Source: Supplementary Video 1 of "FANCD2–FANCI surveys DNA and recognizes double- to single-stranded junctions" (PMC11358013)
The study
The authors use single-molecule imaging and cryo-EM to examine how D2–I, a protein complex of the Fanconi anaemia DNA crosslink repair pathway, interacts with DNA.

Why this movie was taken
It is part of the first, basic look at D2–I on double-stranded DNA. There are no cells. Purified chicken proteins carry dyes: FANCD2 with Cy3 (green) and FANCI with Cy5 (apparently red here; shown as magenta in some of the paper's figures); overlap appears yellow. One λ phage DNA molecule (48.5 kb, about 16 µm), with no dye of its own described, is held by optical tweezers between two streptavidin-coated polystyrene beads (4.35 or 4.8 µm; the large round objects left and right). The DNA was incubated at low force (1 pN) with 5 nM D2–I, then moved to protein-free buffer and held at 10 pN for imaging by confocal scanning, without flow, at 22 °C. Frame interval and scale bar are not given; many frames in the file are repeats.

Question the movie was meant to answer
Where is labelled D2–I along the DNA, and how does it behave over time?

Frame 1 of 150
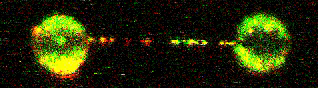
FANCD2–FANCI is a heterodimer that helps repair DNA interstrand crosslinks. Earlier structures of monoubiquitinated complexes show it closed around double-stranded DNA as a clamp, and that work took ubiquitin to be needed to make and hold the closed form (PMC9890228). No ubiquitination machinery is described here, so the movie probes how the purified complex behaves on one λ DNA: whether it stays at fixed sites, slides along the duplex, or falls off.

At this moment D2–I already occupies the DNA, as a row of separate foci along the line between the beads, with gaps that hold no detectable labelled protein. The DNA is unlabelled and is inferred from that line. Because the buffer contains no free protein, these complexes most likely loaded during the earlier incubation and have stayed bound. Toward the right bead, most foci carry both FANCD2 and FANCI signal, as expected for intact heterodimers. Several toward the left bead are dominated by FANCI, perhaps because FANCD2 there is unlabelled or bleached; FANCI without its partner is also possible. Elongated foci could be several neighbouring complexes or one moving during the scan. Signal on the beads probably reflects adsorbed protein or bead fluorescence, not DNA binding. One frame cannot reveal motion.

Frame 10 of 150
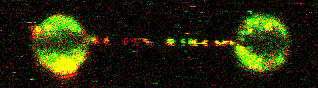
D2–I appears to be moving along the DNA while staying bound. The foci keep their row, but their spacing changes unevenly. The two-colour focus near mid-DNA has shifted toward the left bead by about 0.6 µm, opening a gap from a FANCD2-rich neighbour. Another group has shifted away from the right bead, narrowing the gap ahead of it, while a focus between them has hardly moved. Scaled to the length of λ DNA held at 10 pN, the larger shift covers about 2 kb.

The beads hold position, and DNA stretching would move foci in a graded way, so these differences favour individual complexes sliding. With no flow and no motor described, thermal diffusion is the likely drive, though so short a record cannot establish random direction. Both proteins shift together in the two-colour foci, consistent with intact heterodimers. Near the left bead, foci blur together and separate again, too crowded to track. I see no clear net loss, which suggests stable retention.

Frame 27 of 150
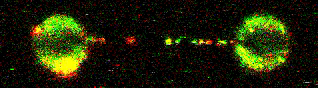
D2–I now shows back-and-forth movement along the DNA, as thermal diffusion predicts. The FANCD2-rich complex beside the two-colour mid-DNA focus first moves away to join the next group toward the right bead, then returns and ends closer to its neighbour than before, a return of about 0.9 µm (almost 3 kb). That neighbour hardly moves, so DNA stretching or bead drift cannot explain it; mobility seems to differ between complexes, though a short record could leave one still by chance. Toward the right bead, clustered foci keep separating and regrouping.

In the left half, the separate FANCI-rich patches blur into one main broad patch, part into two again, and end as one broad focus. Complexes there have probably slid within the resolution limit of each other, but departure or Cy5 bleaching could also remove a patch, so apparent merging is not evidence of binding between complexes.

Across the DNA the FANCI signal falls by roughly a third and FANCD2 by about a quarter. Whole heterodimers leaving would lower both together, so Cy5 bleaching probably takes part, but the FANCD2 fall leaves room for some dissociation, and retention is less certain than I suggested.

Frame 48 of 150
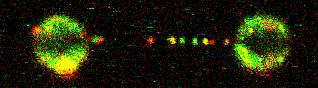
The FANCI-rich complex left of mid-DNA makes the longest excursion so far, travelling about 2 µm (roughly 6 kb, scaled to the held DNA) toward the right bead. The largest shift comes early, then the steps shrink as it nears the two-colour complex, without reaching it. Because it began as a broad, perhaps merged focus, the length of that first step is the least certain. A one-way path like this can arise by chance in a diffusing complex. No flow or motor is described, so directed transport need not be invoked, and slowing by the neighbour is only a guess.

The two-colour complex barely moves at first, then shifts about 0.4 µm the same way, so its earlier stillness was not fixed binding. Beside the left bead, a FANCI-rich complex moves away from a FANCD2-rich one and returns almost to touch it. These opposing movements, with the beads stationary, again favour sliding along the duplex. The travelling complex stays bound throughout; toward the right bead, regrouping foci are too crowded to show whether any left.

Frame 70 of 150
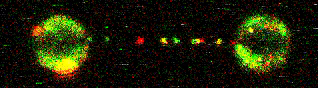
D2–I keeps sliding, and the FANCI-rich complex that travelled toward the right bead now reverses, moving back by about 1 µm (roughly 3 kb). Reversal without flow fits diffusion better than directed transport. The two-colour mid-DNA complex and its FANCD2-rich neighbour shift toward the left bead, swing back and shift again, with changing spacing. Most foci in the right half end nearer the left bead, but one FANCD2-rich focus hardly moves and is met by a two-colour one, so uniform drift cannot explain this.

Partway through, the FANCI-rich focus loses its weak FANCD2 signal while its FANCI signal rises by roughly 40% and keeps moving. Bleaching or blinking of Cy3 would explain the loss, but not the rise; if both changes are one event, Cy3 may instead be passing more of its energy to Cy5 on its partner, which would need the two dyes to come closer. That is a guess, and FANCD2 departure is not excluded. Beside the left bead, FANCI signal is gone at the end, leaving FANCD2 at about the same place and no brighter, perhaps from Cy5 bleaching or blinking. So single-colour foci need not be single proteins, and fading alone does not show release from DNA.

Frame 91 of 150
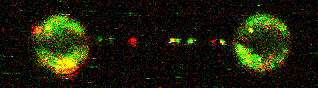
D2–I complexes keep sliding independently on the held DNA. The FANCI-rich complex wavers back and forth and ends about 0.7 µm nearer the left bead. The two-colour mid-DNA complex ends about 0.9 µm nearer the right bead, so the gap between them widens with the beads fixed. This complex and its FANCD2-rich neighbour close up, separate, then meet again without any visible change of order. That would fit clamps unable to pass each other, but brief swaps below the resolution limit cannot be ruled out.

Toward the right bead, a FANCI-only focus leaves its cluster and moves about 1 µm, nearing the last two-colour complex. Beside the left bead, the FANCD2-rich focus that lay against the bead moves out by about 0.8 µm, almost meets its outer neighbour, which has kept only FANCD2, and then draws slightly away. That outer complex wavers by a few tenths of a micrometre and remains on the DNA line, which supports retention without visible FANCI. In the right-hand cluster, one two-colour focus loses most FANCD2 signal, then most FANCI signal; blinking, sequential bleaching or dissociation could explain this.

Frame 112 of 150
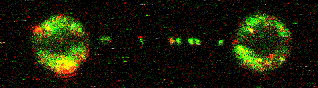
D2–I keeps diffusing along the DNA while its visible labels dwindle. The FANCI-rich complex slides about 1.2 µm toward the two-colour mid-DNA complex, backs off by roughly 0.7 µm, then edges forward again. The FANCD2-rich complex beside the two-colour one moves out toward the next group and largely returns. Within that group, two FANCD2-rich foci draw together beyond resolution and then reappear as a pair, so their apparent merging was neither loss nor stable joining.

Toward the right bead, a FANCI-only focus moves away from the last two-colour complex and then vanishes, by blinking, bleaching or release. In the same step that two-colour complex loses most of its FANCI signal, while its FANCD2 stays as bright and keeps shifting along the DNA. Cy5 bleaching or blinking would explain this without release of the complex.

By the end, the FANCI-rich complex switches label in place. Within one scan of the focus its FANCI signal stops and FANCD2 signal appears, about as strong as before its earlier loss. So FANCD2 had probably been there all along, and the earlier loss was not permanent bleaching. The coincidence suggests that Cy5 on FANCI had been draining energy from Cy3 on FANCD2 and released it on bleaching, which would place the two proteins side by side on the DNA. This is a guess: the last complex lost FANCI without FANCD2 brightening, and Cy3 could have recovered by chance.

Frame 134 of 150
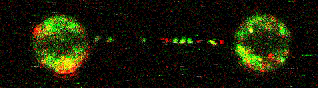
D2–I keeps sliding on the DNA, and returning signals show that lost fluorescence need not mean lost protein. The formerly FANCI-rich complex now shows only FANCD2, drifting toward the left bead and then swinging back about 1 µm. The signal persists and moves as that complex did, which makes lasting FANCD2 departure unlikely.

A FANCI-only focus reappears between the FANCD2-rich cluster and the last complex. It lies close to where the vanished one was last seen, between the same neighbours and about as bright, so this is most likely the same complex, its Cy5 dark for a while and now recovered. With no free protein in the buffer, fresh binding is less likely. It moves little at first, then slides about 0.4 µm toward the cluster as that cluster also moves off. Another FANCI focus emerges from the right bead's edge onto the DNA; it lies beyond the last complex, so it is probably a different one that had been hidden by the bead. The last complex also regains some FANCI signal, so bleaching was not its only explanation. The mid-DNA complex has the opposite flicker: its FANCD2 disappears, partly returns and disappears again while FANCI stays.

The FANCD2-rich pair blurs together, separates again and slides toward its neighbour, forming three resolved foci. Their even spacing is probably transient. Beside the left bead, a broad FANCD2 patch repeatedly resolves into two.

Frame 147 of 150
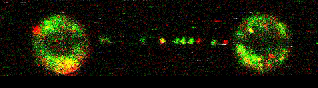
D2–I complexes keep making small, independent excursions along the DNA, and every complex from the previous frame can still be accounted for, apart from two faint FANCD2 foci beside the left bead that blur into one broad patch. The mid-DNA complex, which had shown almost only FANCI, regains FANCD2 signal while wavering and ending about 0.4 µm nearer the left bead. With no free protein, Cy3 recovery on an intact heterodimer is likelier than a new FANCD2 binding.

Its three FANCD2-rich neighbours crowd into a continuous band and then resolve into three again, so close approach is reversible and their order need not have changed. The outermost of them drifts toward a nearly still FANCI-only focus. The last complex loses its FANCI signal again but keeps FANCD2, as the FANCI-only focus beyond it slides about 0.4 µm toward the right bead.

Taken together, the movie favours D2–I staying bound for long periods and diffusing along duplex DNA. Since the start, FANCI signal on the DNA has fallen by about two thirds but FANCD2 by only about a quarter, so much of the dimming is probably Cy5 loss, not heterodimers leaving. Flickering dyes and crowding still prevent a reliable count of dissociations.

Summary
FANCD2–FANCI loads onto intact duplex DNA without any described crosslink or ubiquitination, then slides along it by what looks like thermal diffusion. At frame 1, separate D2–I complexes already occupy one λ DNA, most toward the right bead carrying both labels. By frame 27, complexes wander back and forth while the beads stay put. Between frames 27 and 48, an isolated FANCI-rich complex slides about 2 µm (roughly 6 kb), then reverses by frame 70. Without flow or a described motor, such reversals favour diffusion over transport. From frames 70 to 147, neighbours repeatedly close up and separate, and labels flicker: the wandering complex switches from FANCI signal to FANCD2 signal at frame 112 and still shows FANCD2 at frame 147, and a FANCI-only focus goes dark around frames 104–112 and returns between the same neighbours at frame 117. The mid-DNA complex regains FANCD2 signal by frame 147, more probably dye recovery than new binding. Several complexes therefore remain bound to near the end. A clamp around the duplex would explain this, but earlier work saw the closed form in ubiquitinated complexes (PMC9890228), and this movie cannot show structure. The frame interval is unknown, so rates cannot be given.

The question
D2–I sits at scattered, changing positions along the DNA, and individual complexes slide while staying bound. The movie answers this clearly in qualitative terms: frame 1 shows the distribution, frames 1–27 show independent shifts, and frames 27–70 show a long excursion with reversal. Fixed beads and unequal movements argue against stretching or drift.

It answers only partly how D2–I moves and how long it stays. Random diffusion is the best reading: the wandering complex's mean squared displacement roughly doubles from one scan to two, then levels off, as could happen between neighbours or in so short a track. There is no timescale for a diffusion coefficient. FANCI signal on the DNA falls by about two thirds over the movie, FANCD2 by only about a quarter, so dye loss accounts for much of the dimming, but the early fall of both, frames 10–31, may include real dissociation. One DNA molecule also cannot show sequence preference, and focus brightness does not give the number of heterodimers.

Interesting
1. Neighbouring complexes meet and separate without a visible change of order, most clearly in frames 70–91 and 134–147; the recognisable sequence of FANCI-rich, two-colour and FANCD2-rich complexes is kept from about frame 31 to the end. This could mean that encircling clamps block one another. Confidence is low to moderate, because swaps below resolution would be missed. Mixing D2–I populations in distinct dyes and tracking them at high speed would test it.

2. Complexes differ in mobility: typical steps between scans are about 0.4 µm for the FANCI-rich wanderer, 0.3 µm for the bright mid-DNA complex and under 0.2 µm for the last complex before the right bead. Several heterodimers per focus, crowding, local DNA features or chance could explain this. Confidence is low. Sparse loading, many trajectories with brightness-based counting, and DNA with defined nicks or gaps would separate these.

3. In the wandering complex the two labels trade off: FANCI brightens as FANCD2 fades between frames 57 and 61, and FANCD2 returns during the scan in which FANCI goes out, frame 112. Energy transfer from Cy3 to Cy5 inside one heterodimer would do this, and its rise could mean that the complex changed shape. Confidence is low: two other complexes lost FANCI without FANCD2 brightening, and independent blinking may suffice. Exciting Cy3 alone while watching Cy5, on many single complexes, would test it.

